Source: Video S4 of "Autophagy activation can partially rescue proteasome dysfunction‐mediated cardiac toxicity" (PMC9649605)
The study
The authors reduce proteasome function in Drosophila, either by heart-targeted RNAi or with proteasome inhibitor drugs, and test how genetic, dietary or drug treatments meant to activate autophagy affect the heart and the whole animal.

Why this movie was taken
It is a recording of heart activity in a dissected young adult fly, Prosβ5 RNAi/Gal4 TinCΔ4 (knockdown of the proteasome subunit Prosβ5 with a heart-specific driver), under protein restriction (PR): 7 days on medium with 50% of the standard yeast extract. Its comparison is the same genotype without PR (Video S2, not shown here). The fly was opened in oxygenated artificial hemolymph at room temperature and filmed with a digital camera on a microscope. Single panel; no fluorescent marker is described, so colours are not reporters. No clock or scale bar is visible; frame interval and scale are not stated. Beat counts in the paper are normalized to 30 s and also scored per 5 s.

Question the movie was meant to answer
Does the heart beat in this preparation, and if so where, how often and how regularly?

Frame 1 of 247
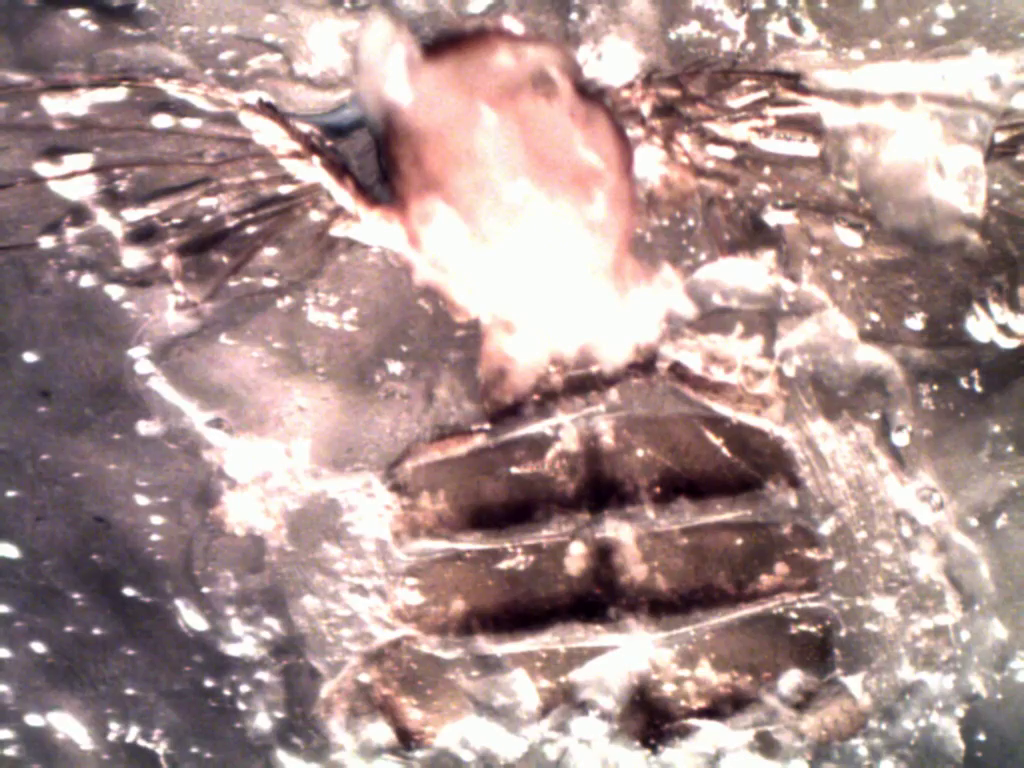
The fly's heart is exposed inside its opened abdomen, still attached to the dorsal body wall. The heart is a thin muscular tube that runs along the dorsal midline, widening near the thorax into the conical chamber and continuing forward as the aorta. In other fly work its beat is myogenic: cardiomyocytes depolarize in waves, calcium triggers their circular myofibrils to shorten, and hemolymph entering through ostia is pumped along the tube. A denervated heart can therefore keep beating in oxygenated hemolymph.

Here the cardiomyocytes carry knockdown of Prosβ5, a catalytic subunit of the 20S proteasome, so damaged contractile and other proteins should be cleared less well. Protein restriction is meant to raise autophagy, a second disposal route, and the movie tests whether such a heart beats, and how regularly.

The thorax and spread wings remain attached, and the pigmented tergites lie largely cleared of viscera. The nearly transparent heart should lie over the dark midline stripe, flanked by pale paired clusters that are probably pericardial nephrocytes or residual fat body. The tube's walls are not clearly resolved, so those clusters may be the best sign of its pull. One still frame cannot show whether the heart is contracting, relaxed or arrested.

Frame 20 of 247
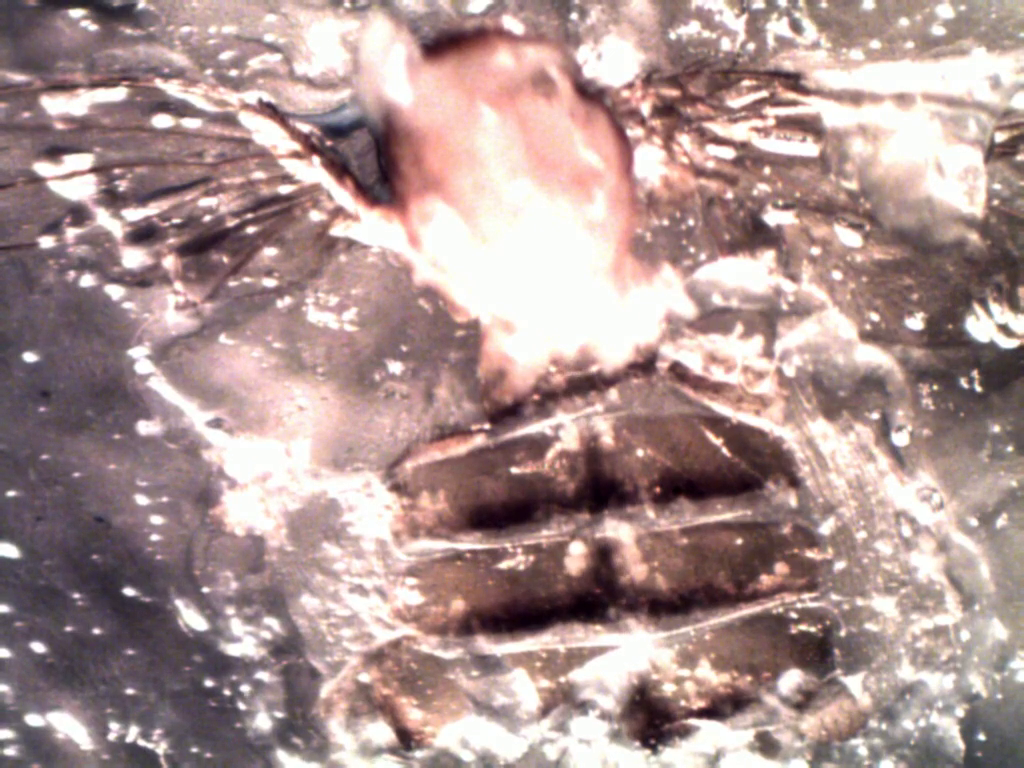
The heart is beating. In both anterior abdominal segments, the pale cells on the two sides of the midline jerk toward each other, the strip between them narrows, and they spring back by the next frame. Seven such pulls fall near frames 3, 5, 8, 11, 14, 17 and 20. The tergites hold still, so the force comes from the heart rather than body-wall muscle or drift.

Each side moves inward by only about a third of a percent of the tergite's width, a few micrometres if a tergite is near 1 mm wide (a guess). The cardiomyocytes' circular myofibrils probably shorten and drag their neighbours; in other fly work, Pericardin and Lonely heart bind the tube to the pericardial cells (PMC3708815). One beat every two to three frames would be absurdly fast at ordinary video rate. Young control hearts in another study had a period near 0.5 s (PMC5242305), so each frame here probably stands for roughly a fifth of a second.

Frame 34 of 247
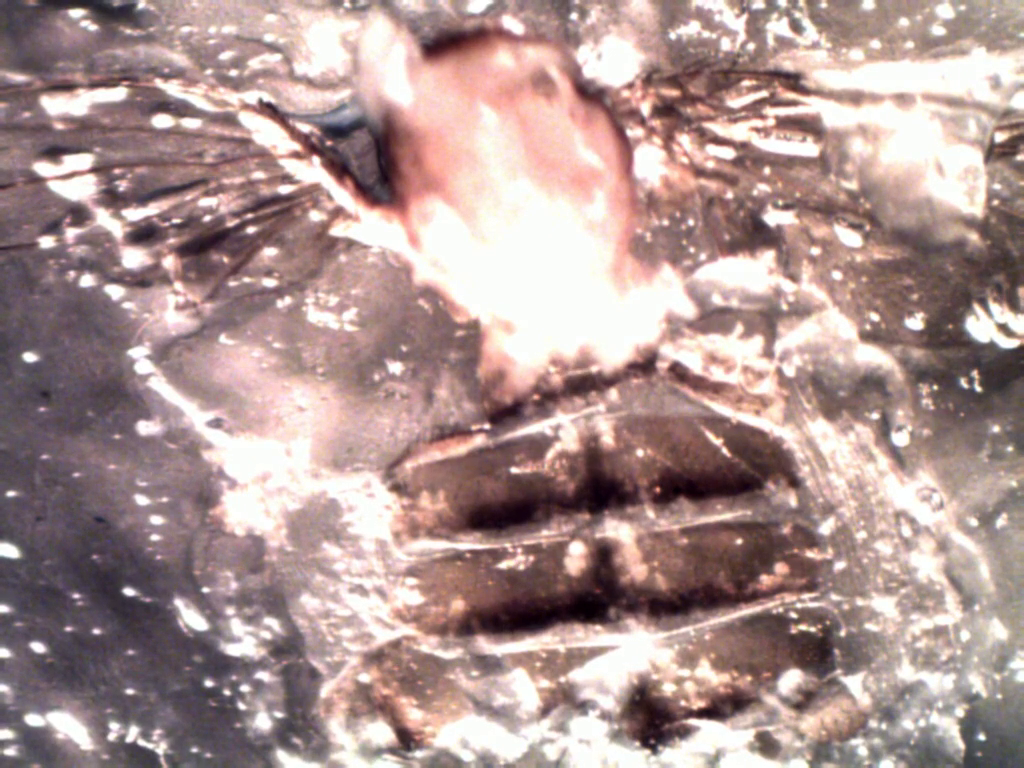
The heart keeps beating, with five pulls on the midline cells near frames 22, 25, 27, 30 and 32. At frame 22 the cells of both segments and the tissue behind them are drawn in together. At frames 27 and 32 the rear tissue moves most, and at frame 30 the cells nearest the thorax do.

This uneven pull probably shows a contraction wave caught at different points along the tube. Two weak or divided beats give its likely direction: the rear tissue moves first, at frames 24 and 32, and the anterior cells follow one frame later. Cardiomyocytes would then be firing from posterior to anterior, driving hemolymph toward the head. In intact flies the wave reverses from time to time (PMC5362267). The direction assumes that no extra beats are hidden between frames, which could make the order appear reversed.

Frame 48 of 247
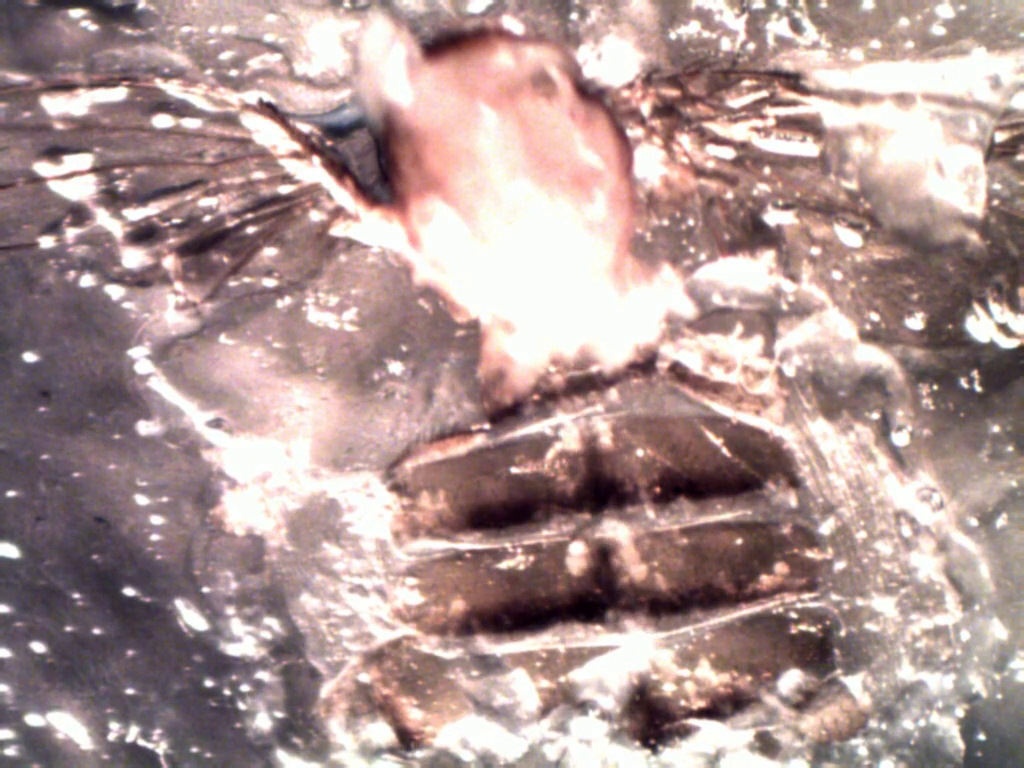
The heart contracts six more times, near frames 35, 37, 40, 43, 45 and 48. The strong beats at 35, 40, 45 and 48 draw in the cells of the second segment from both sides, and the weaker ones at 37 and 43 show in only part of the tube.

The tissue at the thorax-abdomen junction twitches in step with the cells of the first segment, so the beat probably reaches the conical chamber even though glare hides its wall. The tissue behind the second segment moves too. The contraction therefore runs along the whole exposed tube instead of being trapped in one segment, which suggests that electrical coupling between neighbouring cardiomyocytes still works despite the Prosβ5 knockdown. Intervals of two or three frames alternate, as a steady beat of about 2.5 frames would when sampled this coarsely.

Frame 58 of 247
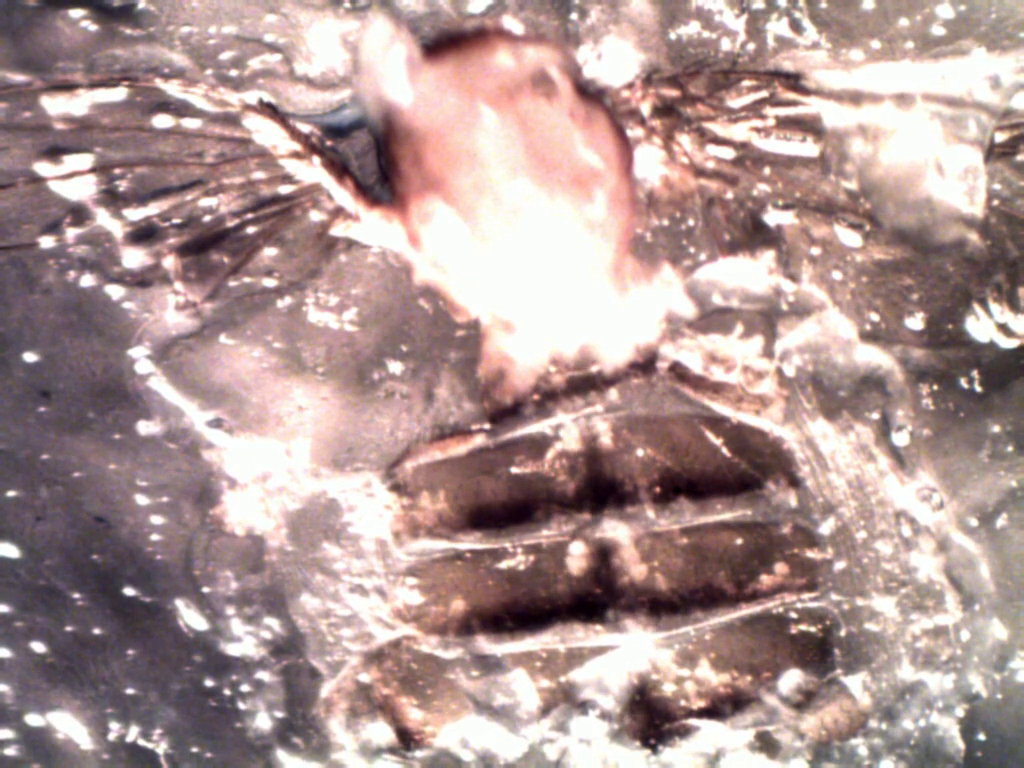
The rhythm continues without a break. The midline cells are pulled inward near frames 50, 53, 55 and 58 and released by the next frame each time. Beats sampled near full contraction move the cells by about as much as in the earlier stretches, so the tube shows no sign of tiring.

Shortening and relaxation are both quick: neighbouring frames rarely catch the same segment strongly contracted twice. That argues against cardiomyocytes stuck in a long contraction, as they would be if calcium were cleared too slowly from around their myofibrils. Fine slowing of relaxation would still be missed, because a whole beat covers only two or three frames. The contractile machinery of this Prosβ5-depleted heart is therefore working, though nothing here reports how damaged its proteins are or whether autophagy has risen.

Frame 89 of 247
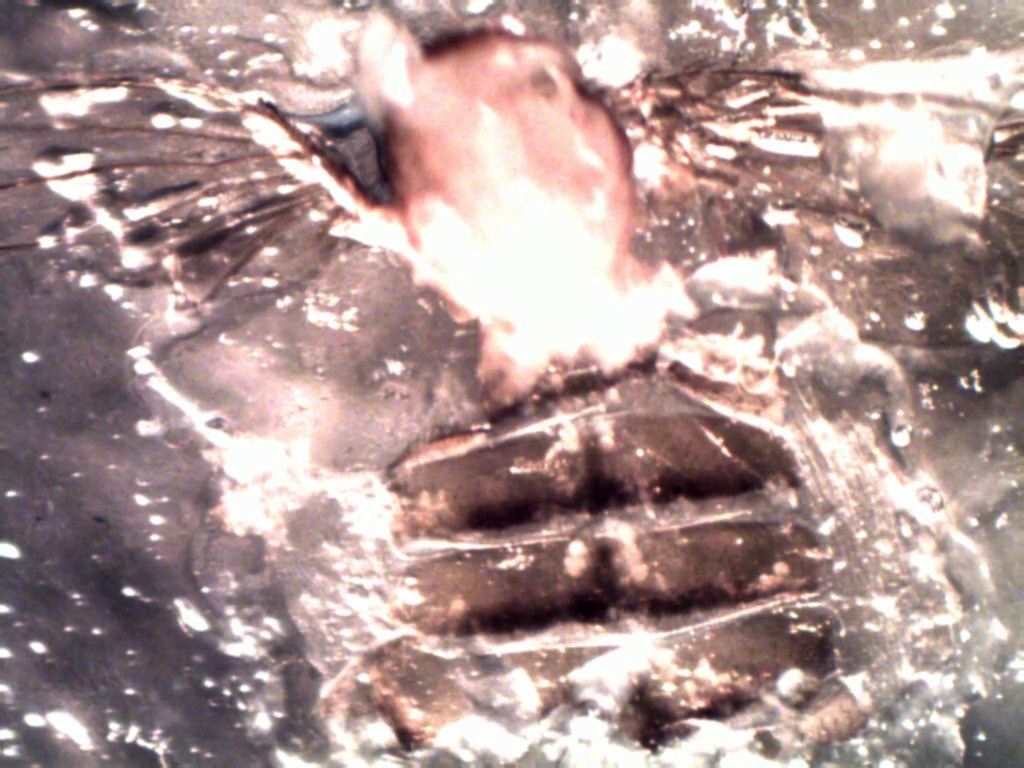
The heart beats about twelve times, near frames 60, 63, 65, 68, 70, 73, 75, 78, 80, 83, 85 and 88, with no interval longer than three frames. This is a sustained, regular rhythm, as expected of a myogenic pacemaker that keeps firing in oxygenated hemolymph.

The strength of the pull seems to vary from beat to beat, but much of that is probably coarse sampling. At frames 75 and 85 the tissue at the rear has moved while the cells near the thorax have not, and those anterior cells pull weakly one frame later at frame 86. A single wave passing forward would look like this. Genuine beat-to-beat differences in force cannot be ruled out. The tergites hold still through the beats, which keeps the motion confined to the heart and its attached cells.

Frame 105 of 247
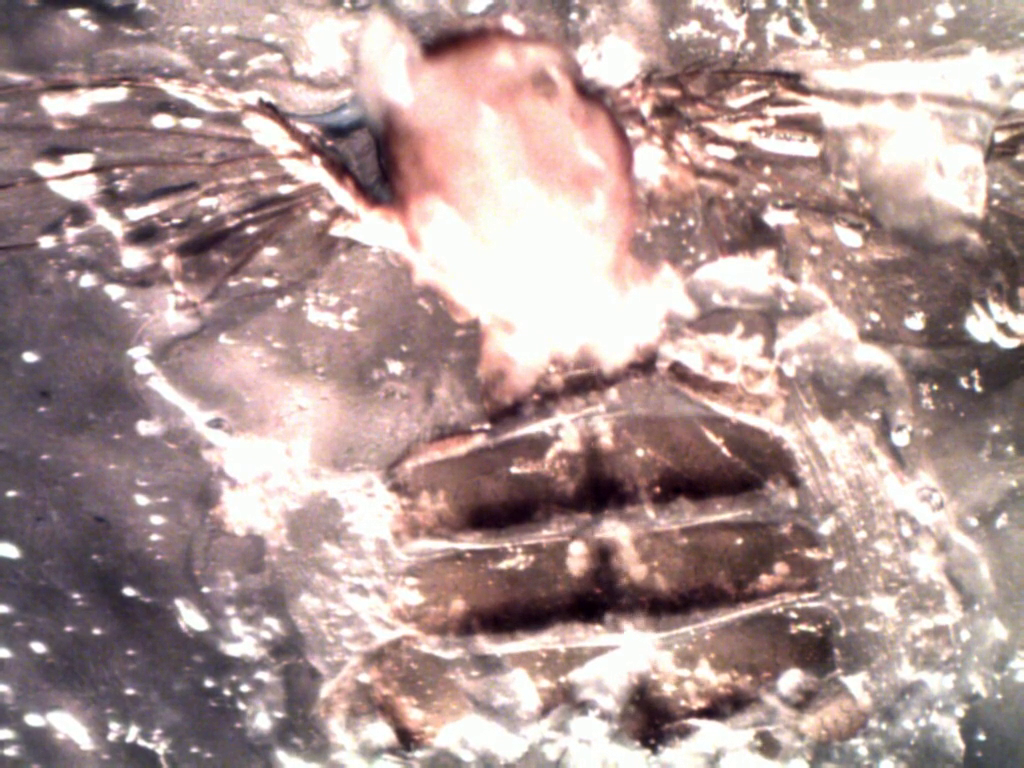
The heart adds seven beats, near frames 90, 93, 95, 98, 100, 103 and 105. At frame 105 a full contraction draws the second-segment cells together from both sides, and by frame 106 they have returned to their resting spacing.

The spacing remains the familiar two- or three-frame alternation, close to one beat per 2.5 frames since the start, and no pause has appeared. At frame 90 the rear tissue pulls first and the cells near the thorax follow at frame 91, again favouring a wave that travels toward the head. A steady rate with steady direction suggests that one posterior pacemaker region is in control, although the tube's posterior end is hidden and cannot be watched firing. Prosβ5 knockdown has not silenced or visibly disordered the heart so far.

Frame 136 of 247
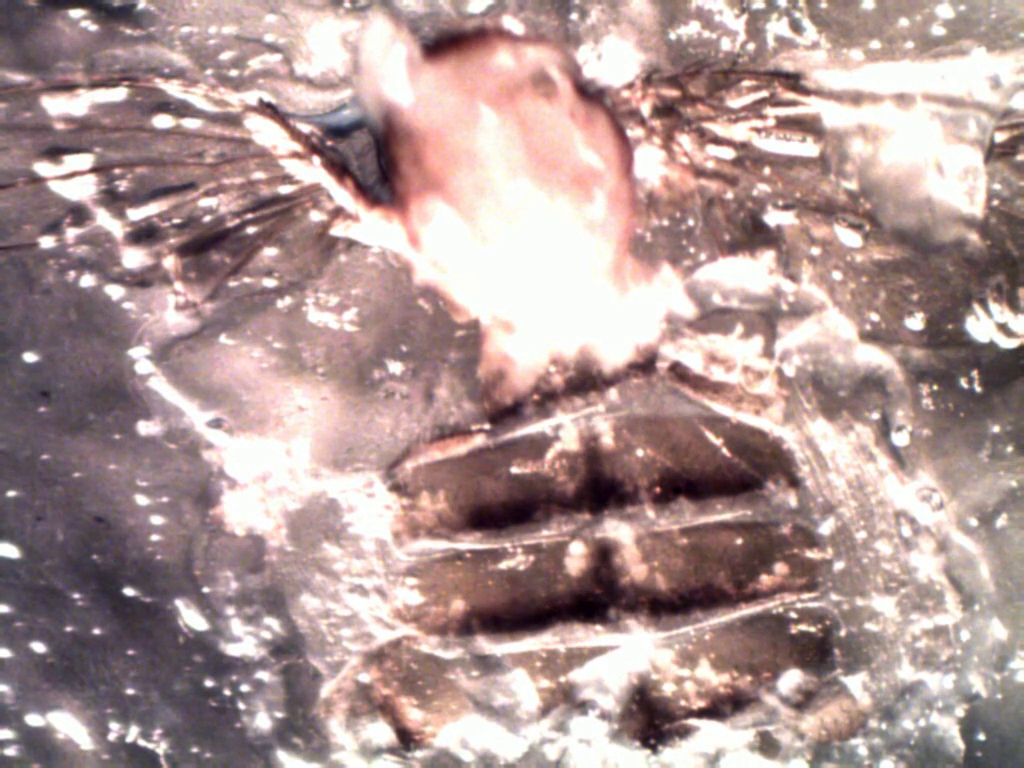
The heart keeps beating but its rhythm looks less even. Clear pulls come near frames 108, 112, 114, 117, 120, 122, 124, 129, 131 and 133. Some successive beats are now only two frames apart, while longer gaps separate 108 from 112 and 124 from 129.

The gaps may not be true skipped beats. A faint inward pull near frame 127 suggests a contraction that fell mostly between frames, and a weaker one near frame 110 is less certain. The next gap opens after frame 133, with the cells at rest through frame 136. Either the pacemaker has sped up slightly and the coarse sampling drops some beats, or the heart misses an occasional one. No pause here lasts more than about two ordinary beats, so the Prosβ5-depleted cardiomyocytes are still firing almost continuously.

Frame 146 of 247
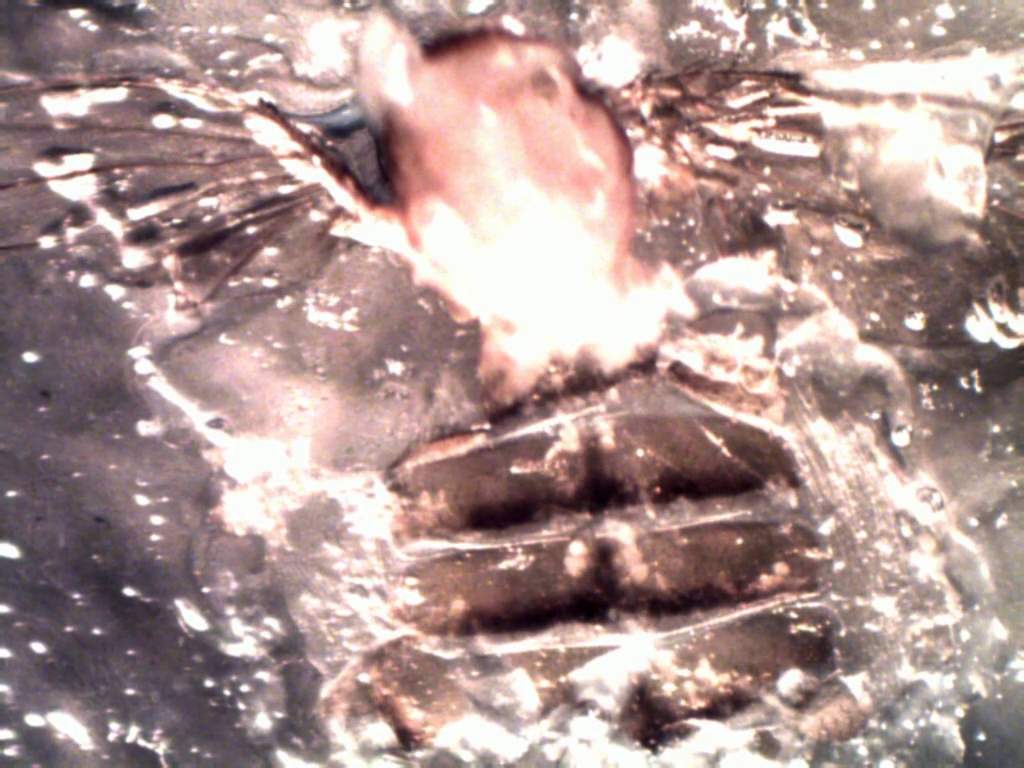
The heart contracts four times in this short stretch, at about frames 137-138, 140, 142 and 144. At the first beat the rear tissue moves at frame 137 and the cells near the thorax at frame 138, so the wave again appears to run forward.

At frames 138 to 142 the anterior cells pull in while the tissue behind the second segment is almost at rest, and at frame 144 all levels are drawn in together. This could be local contraction near the conical chamber. A simpler reading is that the frames catch first the end and then the middle of successive waves, because the beats come at slightly more than two frames. The cells resume their resting spacing between beats, so the heart relaxes each time and is not held in sustained contraction.

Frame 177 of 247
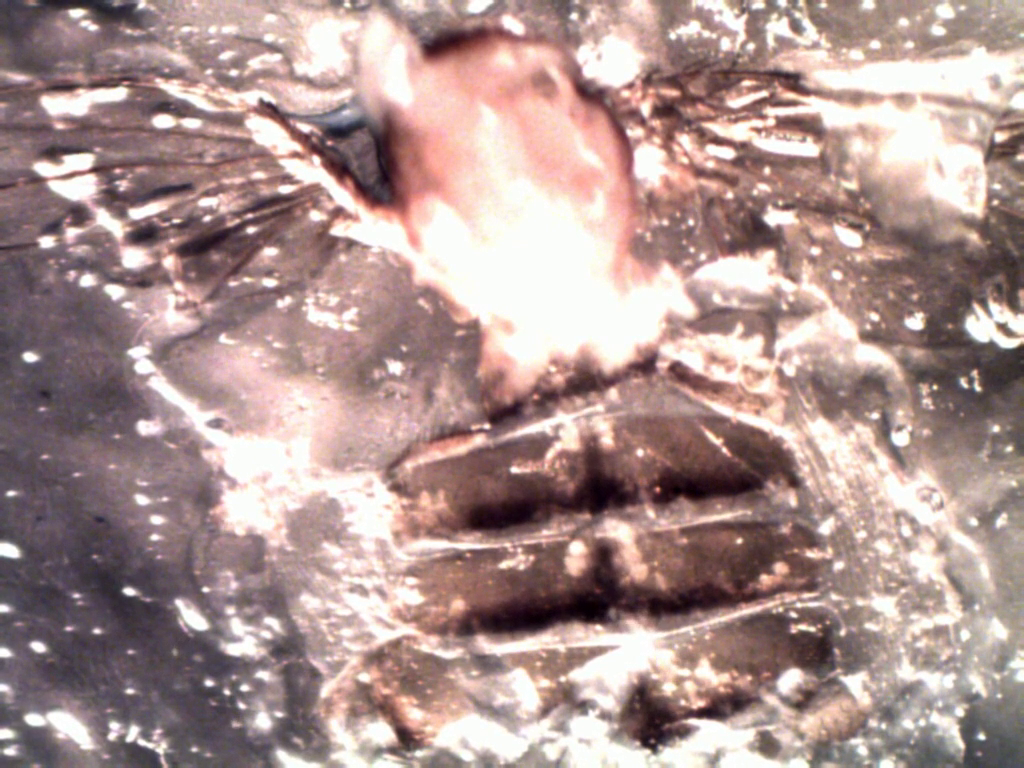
The heart beats steadily, giving thirteen clear contractions near frames 147, 149, 151, 153, 156, 158, 161, 163, 165, 167, 169, 172 and 174, and a faint one at frames 176-177. In the strong beats at 151 and 165, the cells on both sides of the midline move inward together at every visible level, which makes these contractions rather than flicker.

The faint beat shows the wave's order: the rear tissue pulls slightly at frame 176 and the cells near the thorax at frame 177. It looks weak probably because most of it fell between frames. The beats are now about 2.3 frames apart, a little faster than the roughly 2.5 of the first hundred frames. Pacemaker drift or warming under the lamp could do this. Nothing in the recording links it to protein restriction, which began days before.

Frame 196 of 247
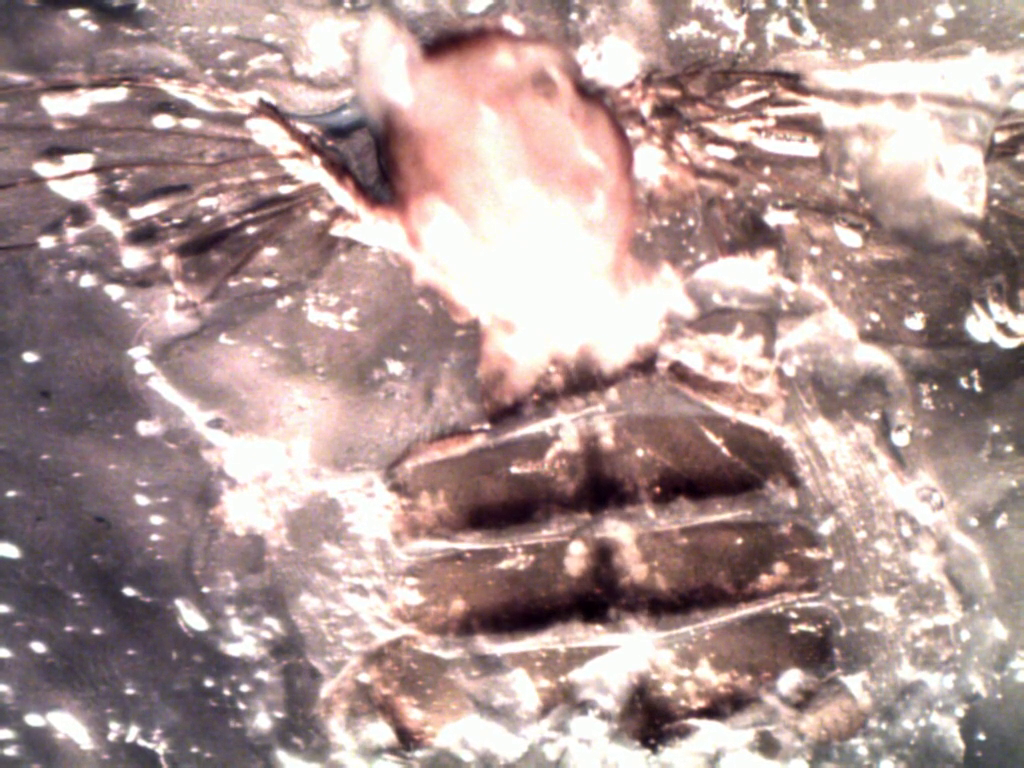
The heart contracts near frames 179, 181, 183, 185, 187-188, 190 and 195. Frames 181, 183 and 190 catch strong beats that pull the cells of both segments together, and the beat at 187-188 passes from the rear tissue to the cells near the thorax.

Between 190 and 195 the heart seems to pause for about two ordinary beats. A small pull at the rear at frame 192 has no clear counterpart in front. It may be a contraction that had just begun when the frame was taken and finished before the next, or a wave that failed to spread forward. Failed conduction would be an interesting defect in stressed cardiomyocytes, but one event cannot show it. The strong beats return with their earlier amplitude.

